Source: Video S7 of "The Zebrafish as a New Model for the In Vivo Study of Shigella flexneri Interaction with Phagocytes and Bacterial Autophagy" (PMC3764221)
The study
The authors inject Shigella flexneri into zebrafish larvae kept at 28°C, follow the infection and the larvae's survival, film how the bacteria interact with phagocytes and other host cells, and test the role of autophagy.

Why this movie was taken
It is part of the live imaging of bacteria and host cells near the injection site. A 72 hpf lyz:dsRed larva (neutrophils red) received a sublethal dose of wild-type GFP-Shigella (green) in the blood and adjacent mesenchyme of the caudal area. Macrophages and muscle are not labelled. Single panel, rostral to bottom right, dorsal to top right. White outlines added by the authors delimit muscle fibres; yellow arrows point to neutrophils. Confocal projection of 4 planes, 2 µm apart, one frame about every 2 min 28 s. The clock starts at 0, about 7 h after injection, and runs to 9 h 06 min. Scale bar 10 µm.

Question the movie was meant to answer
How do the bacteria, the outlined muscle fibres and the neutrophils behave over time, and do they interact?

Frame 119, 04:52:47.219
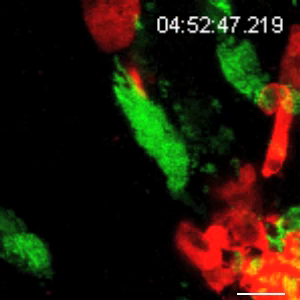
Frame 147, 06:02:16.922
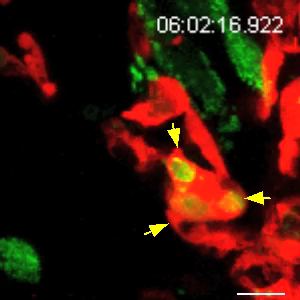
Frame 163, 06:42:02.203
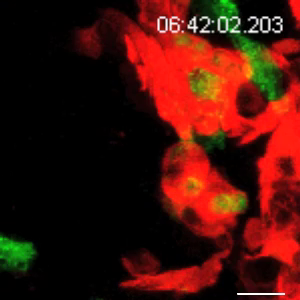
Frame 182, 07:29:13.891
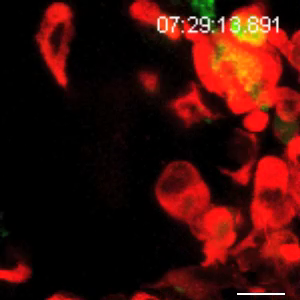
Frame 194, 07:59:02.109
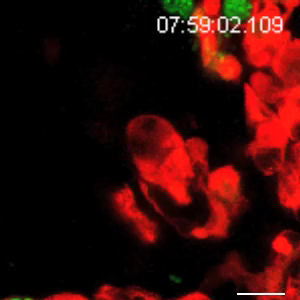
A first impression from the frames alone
Four infected host cells fail within about two hours after hours of stability. Seen: the main array stays stable for about three hours and the dorsal array outlasts many contacts. Then the main array spreads at 5:40 to 5:47, the second fibre is swarmed at 6:37, the dorsal fibre is wrapped at 7:11, and the ventral cell breaks up at 7:21 to 7:27. Inference: the clustering suggests either a shared infection-age clock or a domino effect, in which one rupture recruits neutrophils or releases toxic contents that damage neighbours. The ventral cell failed with no neutrophil in view touching it, which favours a clock for at least that cell. Four events in one larva cannot establish either.

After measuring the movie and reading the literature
Infected muscle cells die one after another
In one infected fish larva, four bacteria-filled cells broke down or were eaten between about 5 h 45 min and 7 h 25 min of filming, but a bacterial array beside them was lost about three hours earlier, so a shared clock or chain reaction is not shown.

What cannot be done comes first: one larva, without a death marker or known invasion times, cannot test a clock or a domino. Four infected bodies do end late in this movie, but only two of four can be dated by a visible break-up.

The main fibre is clearest. Its bacterial array collapses from over 4,000 pixels to 652 within four frames. It first bulges on one flank at 5:45, with no in-focus neutrophil on its rim from frame 129 to 141; neutrophils are on it at 5:50-5:52. A neutrophil does lie at its lower tip, and blurred ones pass nearby outside the imaged depth. The ventral cell sheds specks at 7:22-7:24 with none touching what is visible, but neutrophils had touched it at 6:10 and 7:02, and much of it is out of frame. Its earlier retreat is mostly drift.

The second fibre comes clearly into view only as the main one is eaten, so its long stability is unseen; at 6:37 it is being engulfed. The dorsal fibre is largely covered already at 6:54. Engulfment times are not death times.

Earlier losses were left out. A green cell and streak are covered within 12 minutes, and the array beside the main fibre vanishes around 2:15-3:00 and does not return when neutrophils leave. What these bodies were is uncertain. Counting them matters: four of four losses in 99 minutes has a chance of 0.021, four of five 0.079, four of six 0.187. The middle figure leans weakly towards clustering, and so against my reading; the window was also chosen after the fact.

The early neighbour is the only natural test of a domino. The main fibre outlived it by over two and a half hours, with neutrophils on its rim in 33 of 40 frames around that loss, but in only 7 of the last 41 before its own failure. One neighbour cannot settle the matter. A strict clock fits poorly, since bodies side by side ended hours apart and were filled very differently; a loose effect of infection age stays open.

None of three other movies shows the pattern, and none covers fibres at this age.

The source paper already gives three of the four events with times and reads them as dying cells cleared by neutrophils. What remains new is one cropped cell and an untested idea about timing.

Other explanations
1) Shared infection-age clock, loose form (about 22%). For: one injection time; 4 of 5 fibre-like losses within 99 min; main and ventral break up 1 h 37 min apart with no in-focus contact at the break. Against: neighbour array lost about 3 h earlier; fill differs greatly (main packed, second only rim-lined); invasion times unknown. Not excluded.
2) Domino by toxic contents or neutrophil damage (about 8%). For: main, second, dorsal follow one another across the field. Against: the neighbour's loss did not bring the main fibre down for over 2.5 h; neutrophils were on more than 5% of the main rim in 33 of 40 frames in 51-90 without failure, but in only 7 of 41 in 101-141 before failure. This is one neighbour, one natural test. Ablation test not possible here. A weaker form, released material drawing neutrophils to cells already dying, stays open.
3) Movement or focus change (about 3% for all four; larger for the second fibre). For: 27 px landmark drift, second fibre comes into view at 143-144. Against: visible bulge, shed specks, green inside neutrophils.
4) Imaging stress (about 2%): untestable, no unexposed region.

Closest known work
Nearest: PMC3764221 (opened, source): same movie, three of the four events with times, read as death then neutrophil scavenging. Left as new: one ventral cell's break-up and an untested remark on timing.
PMC5894947 (opened, review): repeats the scavenger account; no synchrony in the passages read.
PMC5507465 (opened): hindbrain infection, dying macrophages engulfed by neutrophils; not muscle.
PMC12239579 (opened): human enteroids, OspC3 delays epithelial death during spread; other tissue, no test of neighbour timing seen.
PMC7372224 (opened): neutrophils touching necrotic tissue propagate alarm signals and swarm; concerns neutrophils, not death of neighbouring fibres.
PMC8298094 (abstract only): swarms in zebrafish tail injury.

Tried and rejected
Neutrophil contact as immediate trigger of the main fibre: in-focus rim contact is zero in frames 129-141, though blurred red is near the tip. Ventral shrinkage before break-up: mostly drift. Brightening as a countdown: mean green flat at about 148-164 from frame 41 to 141 while area grows; display values. Automatic tracking of the dorsal fibre failed once it was covered, so it was judged by eye. Same larva in S6 and S7: undecided.

